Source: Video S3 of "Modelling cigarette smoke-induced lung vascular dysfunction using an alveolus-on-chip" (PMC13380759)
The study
The authors embed primary human lung endothelial cells and pericytes in a fibrin-collagen gel in an open-top chip, where they assemble into 3D vascular networks. The gel chamber lies between two medium channels, separated from them by rows of micropillars. Elsewhere in the study, alveolar epithelial cells are grown on top and exposed to cigarette smoke.

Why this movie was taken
It belongs to the perfusion tests of endothelial-pericyte networks, with no smoke treatment described. The network was fixed and stained before the test, so it is not alive. Red: phalloidin (filamentous actin of the network cells). Blue: 2 µm fluorescent polystyrene beads, not nuclei. Green: live THP-1 human monocytes labelled with calcein-AM. For the tests, more liquid was put in the left channel than in the right, giving a hydrostatic pressure difference; how the image is oriented relative to the channels is not stated. Single panel, 10x objective. Caption scale bar 150 µm, not visible in the frames shown. No printed clock; the frame interval is not given, and many frames of the file are repeats.

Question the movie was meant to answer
Do the beads and monocytes move, and if so, where do they travel relative to the red network?

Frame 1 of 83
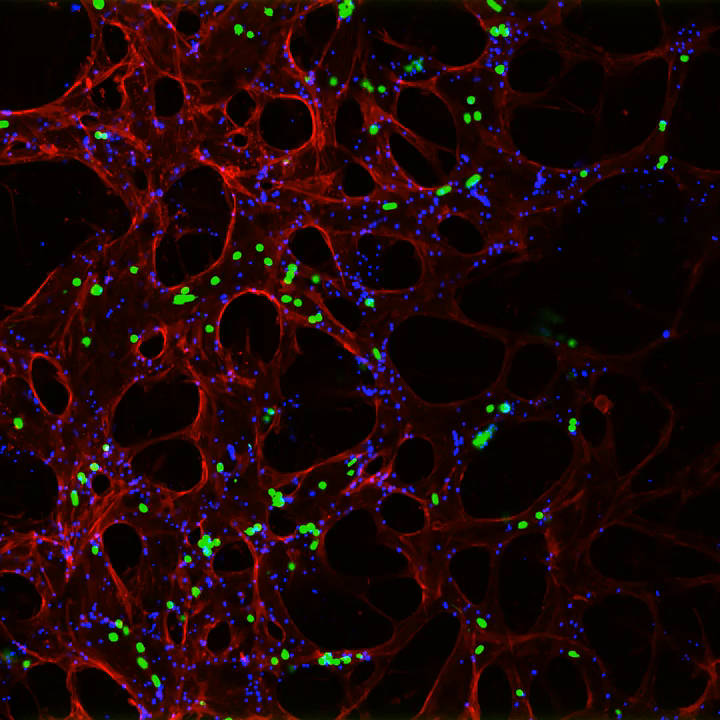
Endothelial cells and pericytes have built a branched, interconnected plexus in fibrin-collagen. In such cultures, endothelial cells join into cords that hollow into lumens, and pericytes settle on their outer surface. Phalloidin labels actin in both, so the two cannot be told apart here. Actin bundles line many vessel margins around rounded islands of gel, and the plexus runs from broad, confluent vessels to slender branches. Because fixation has stopped contraction and signalling, the network now acts as passive plumbing; only the THP-1 monocytes are alive.

The test asks whether a pressure difference can drive particles through continuous lumens. Fibrin-collagen pores are probably too small for 2 µm beads to pass freely, so leaks or blind ends should show up as beads in the gel or stalled particles.

Beads and monocytes already lie throughout the network and are scarce in the gel islands, which suggests they entered through open lumens, although overlap in a flat view cannot prove they are inside. Most monocytes are round, some are elongated, either squeezed or smeared by motion during acquisition, and several are clumped with beads, perhaps lodged or adherent. One frame cannot separate flowing particles from trapped ones, so perfusion remains to be shown.

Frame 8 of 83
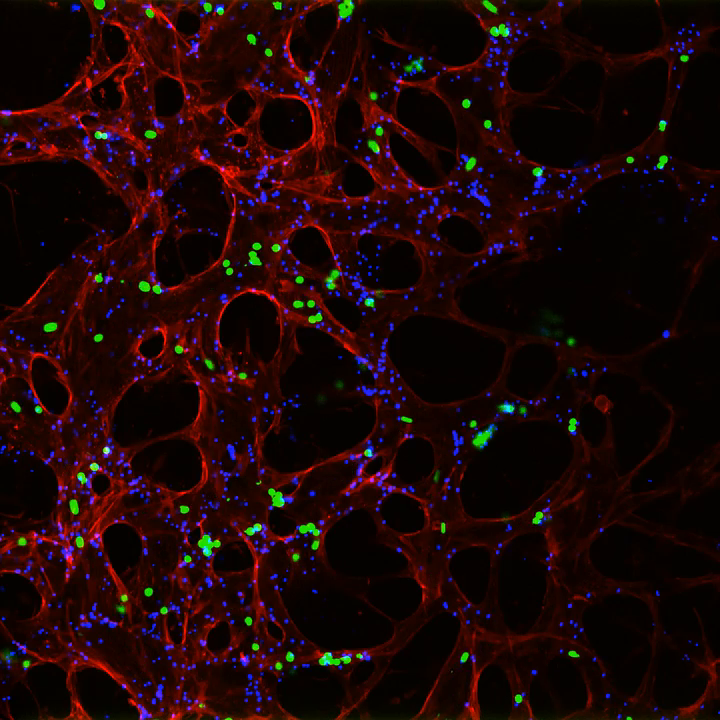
The monocytes are moving through the fixed plexus, so at least part of it is open to particles the size of a cell. In the broad vessels between gel islands, many isolated monocytes have left their earlier places and others have appeared, while the actin outlines stay put. New ones also appear in slender branches toward the sparser side. They stay almost entirely over the network, which favours luminal transport. One isolated monocyte can be followed along a slender outer branch: it advances toward the sparser side in two similar steps of about three cell diameters each, as expected of a cell carried in steady flow. In the broad vessels most paths are still untraceable across the jumps, and with the frame interval unknown, speed cannot rule out crawling.

Monocytes clumped with beads mostly hold position, as do nearly all beads. Clumps are probably wedged or stuck to the wall; fixed endothelium cannot mount new adhesion responses, though preserved ligands could still bind. Two faint, blurred monocytes advance across a large gel island one behind the other on the same line, so they probably follow a vessel at another depth, although movement through the gel is not excluded. Other blurred monocytes, over islands on the sparser side, stay put.

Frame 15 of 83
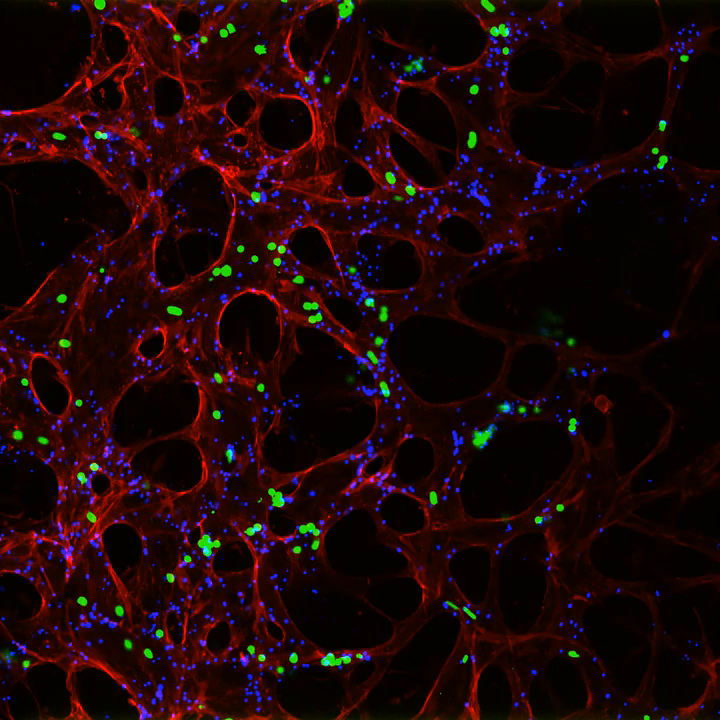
Flow is carrying monocytes through connected lumens, and a net direction is now traceable in a broad vessel too: toward the sparser side of the plexus. In a broad central vessel, a loose group drifts together, its members slowing as they near a gel island, as expected where a stream divides around an obstacle. A shared drift that follows vessel geometry fits pressure-driven transport better than independent crawling.

Several monocytes now lie in file along a narrower passage between islands, some elongated along it, probably squeezed or blurred by motion. Of the two blurred monocytes over the large gel island, the leader has apparently reached the vessel on the far side and the other follows the same line, again favouring a hidden branch.

Arrest is partly reversible. One member of a stalled pair beside a large island has separated and moved on, while another monocyte in a slender branch has advanced up to a stationary pair, perhaps the start of a plug. Most beads stay put although the much larger cells pass, so wall adhesion or settling in slow flow is likelier than lumens too narrow for them.

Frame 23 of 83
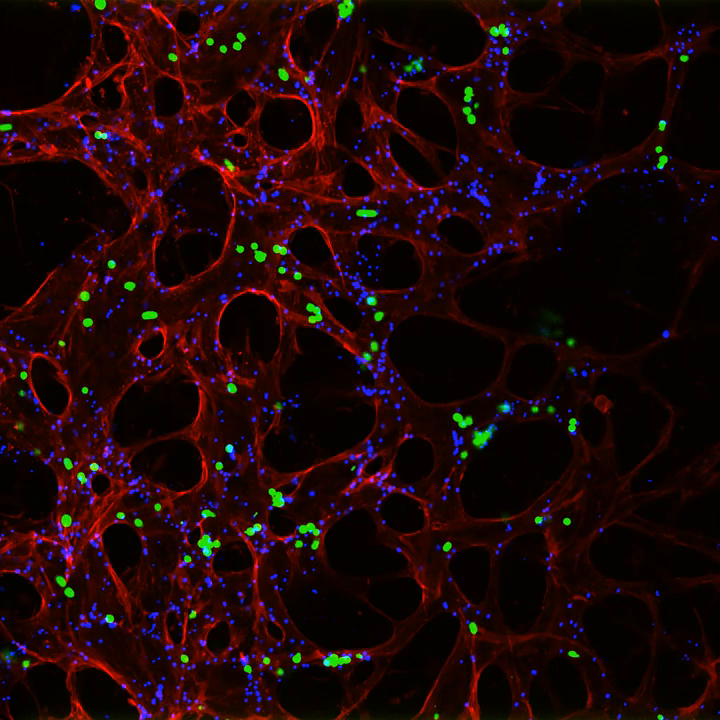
The narrower passage between islands is carrying monocytes in batches. The file seen there earlier has cleared; similar monocytes then appear round the next island's margin, some later gathering beside the stationary monocyte-bead clump further along. A few new monocytes have since entered the passage. Identities across the jumps are inferred, but clearing and refilling shows that the passage stayed open and the earlier file was not lodged there.

Transport is very uneven. The loose group upstream barely creeps, while its leading member pulls away, and in a broad vessel nearby what is probably one monocyte covers a longer path and appears stretched along it, most likely by motion blur. Flow probably concentrates in lower-resistance routes, leaving the group in slow flow or dragging against the wall. Beside the round island, two creeping monocytes have closed up on a stationary pair, making a compact group of four.

In the slender outer branch, the late arrival now sits closer to the stalled pair, supporting a local hold-up there. Most beads have not moved. Over the large gel island, the second blurred monocyte has reached the far margin and another has appeared at the near margin, so that route keeps being used.

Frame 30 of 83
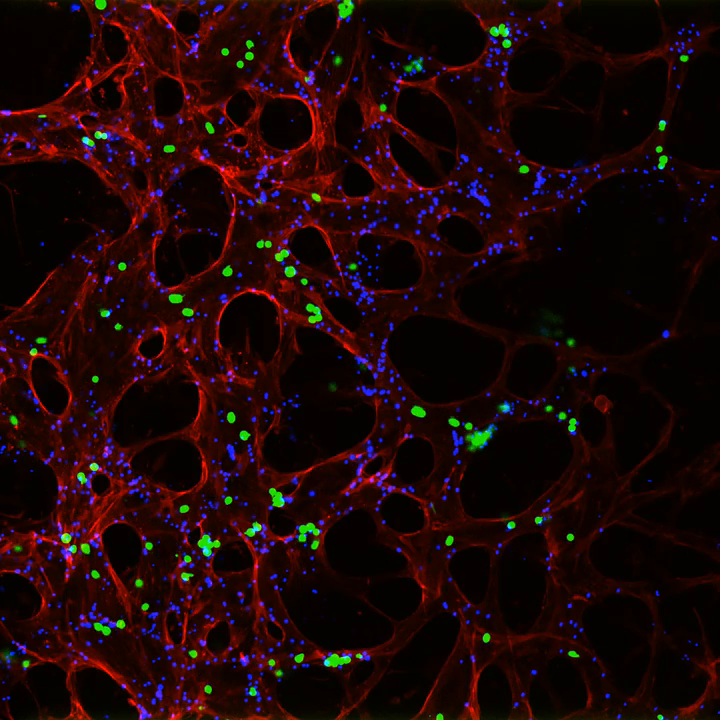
The network keeps passing monocytes along, and some clumps prove to be partial obstructions rather than plugs. Near the upper edge, a file of four rounds an island's margin to a stationary clump and is then mostly gone, with perhaps one cell left behind, so liquid probably still flows past the stuck cells. The central passage also empties again: two cells advance along it, then an elongated monocyte appears downstream. Beyond the large clump there, two others creep along a slender branch until one almost touches a stalled pair.

The latest blurred monocyte now crosses the large gel island in successive steps toward the sparser side, through almost the same positions as the two before it. Gel pores are far smaller than a monocyte in comparable gels (about 2 to 3 µm in collagen and under 2 µm in fibrin, PMC4538789), and a shared line is hard to explain by free drift, so these cells probably follow a vessel at another depth. A leak along one fixed crack remains possible. Lying over an island therefore does not by itself mean being trapped in gel.

The central loose group still creeps, and most beads stay put.

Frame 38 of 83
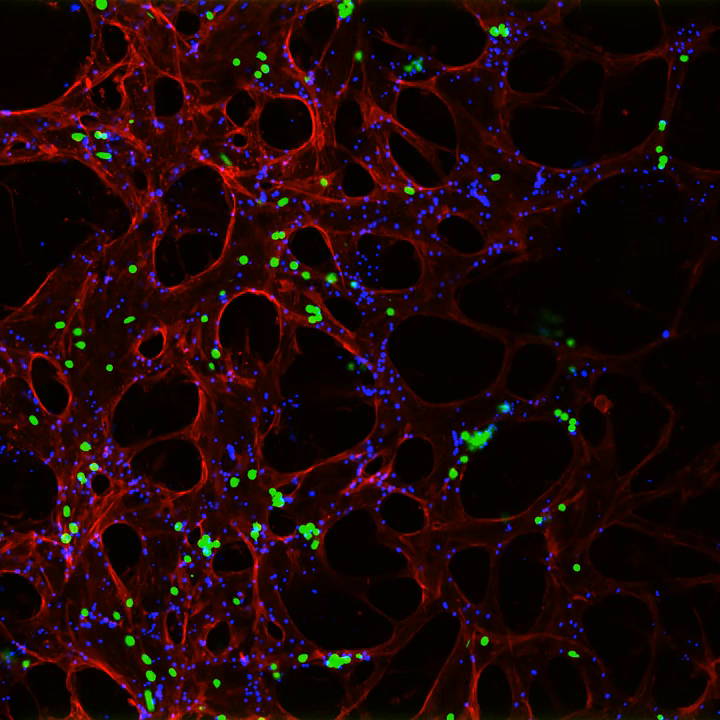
The plexus is still carrying monocytes toward its sparser side, and cell and bead behaviour now separate more clearly. A pair in a broad vessel moves over a stationary bead clump and on downstream, and three cells near the lower edge leave a row of beads behind. Neither bead deposit is visibly displaced, so both were probably settled or stuck to the wall while cells rode in the stream above them. Some of the "monocyte-bead clumps" I described may therefore have been brief overlaps rather than adhesion.

Arrest remains local. The cell probably left behind at the upper clump is gone, and along the lower margin of the large island beyond the central passage a monocyte apparently passes a stationary one. In the slender branch beyond the central clump, however, followers have closed up on the stalled pair, making a file of four, as expected at a narrowing or partial plug.

The central loose group advances, stretching into a file. The blurred monocyte slows as it nears the far margin of its gel island, as its predecessors did.

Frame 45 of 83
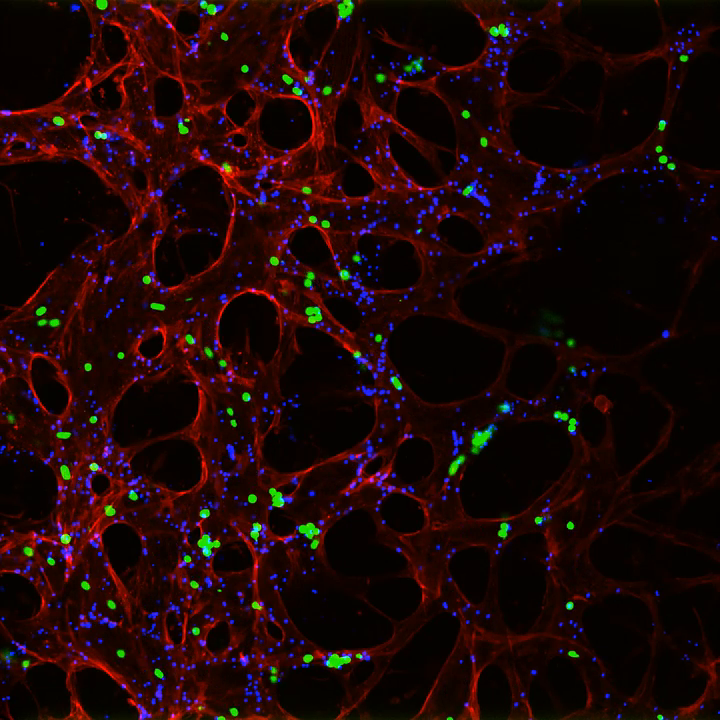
The perfused plexus is now visibly splitting its stream of monocytes, as parallel open channels should. At the small island beside the central group, a pair rounds one margin in successive steps while two neighbours pass along the opposite side. This directly supports the flow division I earlier inferred only from slowing cells. Nearby, a chain of monocytes skirts a round island and runs on between gel islands. Fresh cells appear at the denser side, so supply continues.

The large central clump probably diverts cells more than it stops them. The two monocytes behind it are gone, a similar pair then travels along the lower margin of the adjoining island, and new cells take their place at the clump; identities are inferred. In the slender outer branch, one member of the stalled pair slips ahead, so that hold-up is leaky, whereas the file of four beyond the clump stays put. The stationary beads remain a poor guide to flow.

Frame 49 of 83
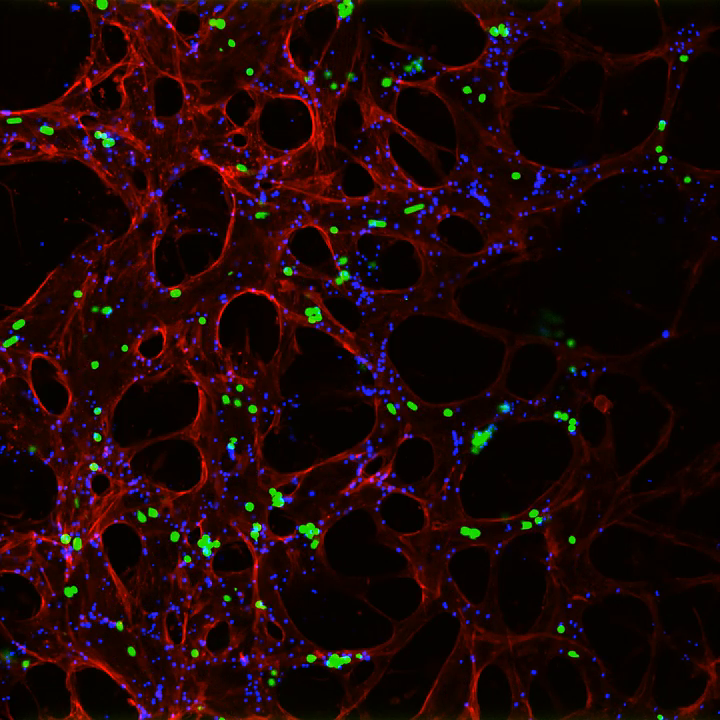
The pressure-driven stream still reaches cells well into the sparser plexus, though at very unequal speeds. The central passage has emptied again, and three monocytes, probably the ones last seen in it, now follow the bend toward the large clump. At that clump, the elongated monocytes beside it are gone while the core stays, and a similar pair appears along the lower margin of the adjoining island. This repeats the earlier sequence and strengthens the bypass explanation, though identities are still inferred.

In the broad vessel upstream of the bead deposit, two monocytes are stretched along the vessel axis. With so much room, motion blur from fast flow is likelier than squeezing. The central loose group stays mostly round and creeps; two of its members have reached another bead clump, which has not moved.

In the slender outer branch, the freed monocyte moves further ahead while the two behind it remain stuck, so release there is cell by cell. The file of four has not moved. Elongated newcomers at the denser side suggest continued inflow.

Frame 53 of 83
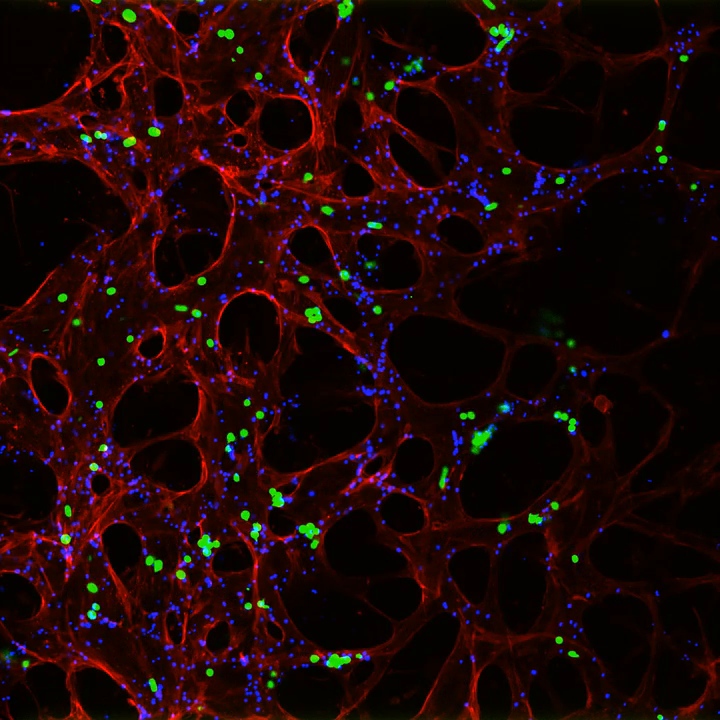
The flow is now carrying cells around the large central clump by a visible detour. Of the three monocytes last seen approaching it, two have probably reached the vessel just upstream, while one, or a newcomer, appears elongated along the adjoining island's side, between the approach and the lower margin. This position fills the gap in the bypass I had inferred. Along that margin, cells downstream have also advanced, probably closing up on a small cluster there.

The group beside the small island has largely dispersed. The chain that skirted the round island now forms the central loose group, and it is shearing apart: two members advance much further than their neighbours, so flow speed or wall drag probably differs across the same broad vessel. One of two monocytes at the bead clump ahead of it appears to have moved on without shifting the beads, suggesting weak attachment or mere overlap.

Near the upper edge, elongated newcomers reach the stationary clump. In the slender outer branch, the freed monocyte edges onward while the pair behind stays stuck; the file of four also remains arrested.

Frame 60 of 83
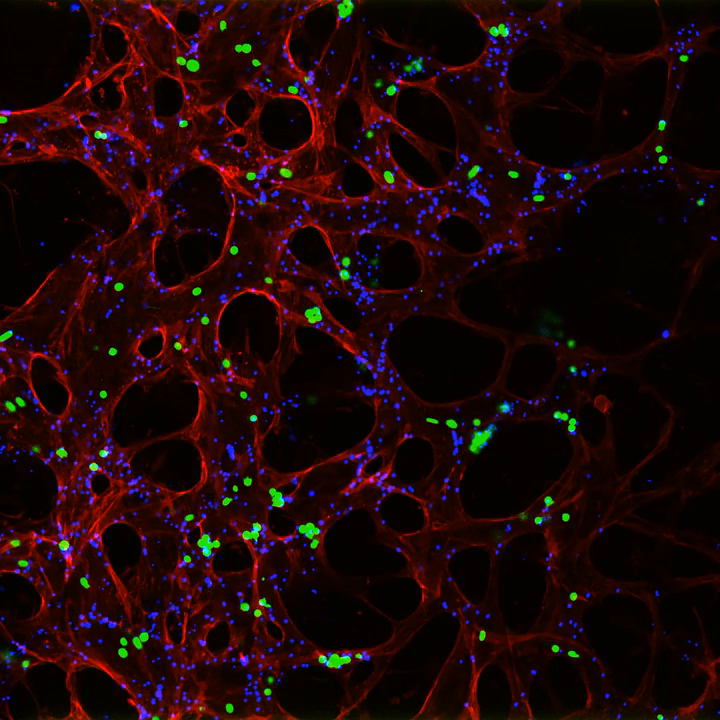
The plexus is sending monocytes down diverging routes, so the direction I called "toward the sparser side" is only an overall trend. On the denser side, loose cells run toward the lower edge, and one slides past a stationary monocyte and carries on, so that vessel stays open around its lodged cell.

The detour beside the large central clump also appears to fork. Its elongated monocyte probably continued into lower branches instead of following the adjoining island's margin, while a fresh pair from the central passage approaches the clump. Arrest changes cell by cell: elongated arrivals leave the upper clump, but one member of the central loose group closes up on a stationary clump. The file of four and the outer-branch pair stay stuck.

One cell, probably from that loose group, blurs as it crosses a gel island. This favours a route at another depth, though leakage remains possible. Most beads still do not move.

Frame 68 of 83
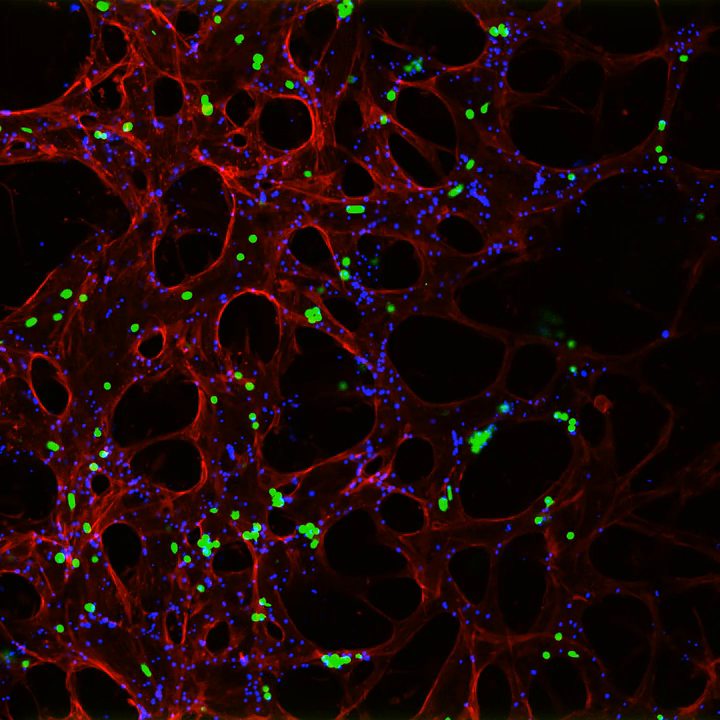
The flow is now steering a pair of monocytes around the large central clump rather than through it. The fresh pair leaves its approach, turns down the adjoining island's side, and reaches the fork below, while the clump's core stays put. The pair's elongation along this path probably reflects squeezing, motion blur, or both. This strengthens the detour explanation, although which lower branch they will take is unresolved.

On the denser side, the batch heading toward the lower edge apparently leaves the field, some members blurred lengthwise, and upstream cells replace it. In contrast, part of the central loose group closes up behind a bead-associated monocyte until two nearly touch, suggesting local drag. Even that leading cell creeps forward, so its attachment is probably weak.

One blurred monocyte continues across a gel island, again favouring a route at another depth. The file of four, the outer-branch pair and most beads remain in place.

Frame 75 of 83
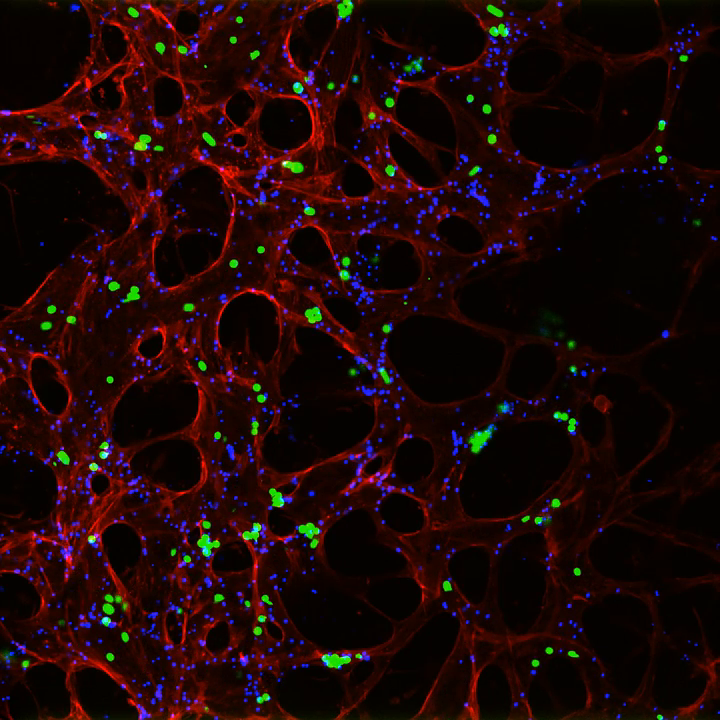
The flow now splits the detouring monocyte pair at the fork below the large central clump. One cell probably continues down a slender branch between islands while its partner follows the adjoining island's lower margin, so both outlets seem open. This resolves the route I left open, although identities are inferred across jumps. Another elongated monocyte and a round one behind it have reached the approach, so supply continues.

The central broad vessel divides its stream too. Some cells climb around the round island's upper side, while another skirts the small island and drops into the neighbouring passage. Behind them the loose group keeps much of its formation as it advances, and three more monocytes enter in its wake, a coordinated drift better explained by bulk flow than by crawling.

The file of four, the outer-branch pair, the clump cores and most beads remain in place, so arrest persists locally while the plexus stays perfused.

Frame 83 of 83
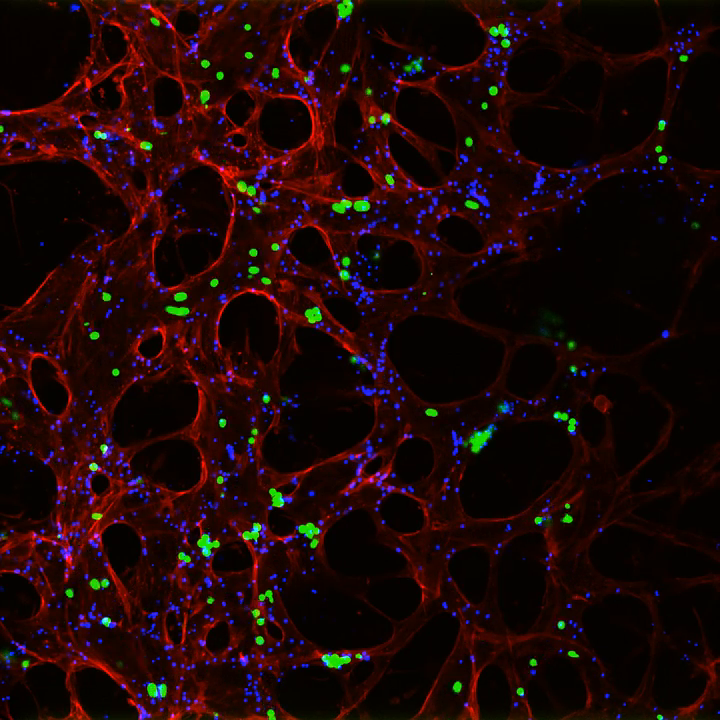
The fixed plexus keeps distributing monocytes to the end, carrying them through joined branches over different routes. On the denser side, a neighbouring pair passes from upper vessels to the central junction, while another group leaves its bead-associated neighbour and nears the lower edge. Ahead of the central loose group, two lead cells barely creep, suggesting slow flow or wall drag there. Their followers do not close up on them but veer toward the large gel island, and one probably turns off at its margin, blurring where earlier cells began their crossing.

At the large clump, the elongated monocyte from the approach reaches its side and is then gone, probably into the detour; the round one follows, now elongated. Below the fork, cells descend slender branches toward the lower edge, so both outlets probably still drain. The file of four, the outer-branch pair and most beads have not moved.

Taken together, monocytes move mainly over the network, strongly favouring perfusable lumens with local hold-ups. Bead immobility probably reflects settling or adhesion, not closed vessels. A flat view cannot exclude all leakage, and fixation means living barrier or adhesion responses were not tested.

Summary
Endothelial cells and pericytes built this plexus before fixation, so during the movie it is passive plumbing: pressure moves liquid, and branch geometry and wall contact probably decide where live THP-1 monocytes go. Times are frame numbers because the interval is unknown; the 83 frames hold only 23 distinct pictures.

By frame 8 many single monocytes had moved while the actin outlines stayed put; by frame 15 a loose group drifted together, mostly toward the sparser side. From frames 15 to 30 a narrow passage between gel islands filled and emptied repeatedly. Around frame 45 cells passed a small island on both sides, and by frame 60 some on the denser side ran toward the lower edge. From frames 53 to 75 cells probably detoured around the large central clump and split at a fork below it. Fresh cells kept arriving to frame 83.

Arrest was local. A file of four formed beyond the clump by frame 38 and stayed, while one cell slipped from a stalled outer-branch pair around frame 45. About 97% of roughly 1,000 beads are in the same place at the end as at the start.

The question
The movie answers this partly. Monocytes clearly move: between frames 1, 23, 45, 60 and 83 free cells change places while the network stays fixed. They travel mainly over the actin-stained vessels, around gel islands and through branches (frames 15–23, 45 and 68–75), strongly favouring open lumens. Most beads stay in place from frame 1 to 83, so they show where particles lodged, not how they travelled.

Some blurred cells cross a large gel island (frames 4–19, 23–38 and 57–75). They pass through nearly the same positions each time and slow toward the far margin, which favours a vessel at another depth over random leakage. A flat view cannot prove this, nor that other cells are inside lumens. Many paths are inferred across jumps, and absolute speed cannot be measured.

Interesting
1. Stationary beads share vessels with moving, larger monocytes. The beads probably settled or stuck to fixed walls, perhaps before the movie began. In the paper's bead-only perfusion movie, beads of the same size stream around gel islands while parked ones accumulate, which supports gradual lodging, although that is another recording and its fixation state is not given. I am confident of the contrast, less of the cause. Coating beads with albumin or PEG, varying pressure and locating beads by confocal z-stacks would test it.

2. Some arrest sites gain cells: two monocytes beside the round island become a compact group of four by about frame 23 that persists to frame 83, and the stalled pair beyond the central clump becomes a file of four. Narrowings or sticky wall patches could act as traps. Accumulation is fairly certain, the mechanism is not. Lumen reconstruction, and comparing monocytes with inert cell-sized beads, would separate geometry from adhesion.

3. Cells take very unequal routes and speeds, even within one broad vessel. Between successive distinct pictures, creeping cells advance about half a cell diameter, while a cell in the detour, if correctly identified, advances about twelve. If living networks behave similarly, shear and monocyte delivery would differ among branches. I am confident of the unevenness, not its cause. Faster imaging with neutrally buoyant tracers, plus flow modelling on measured lumens, would separate stream speed from wall drag.

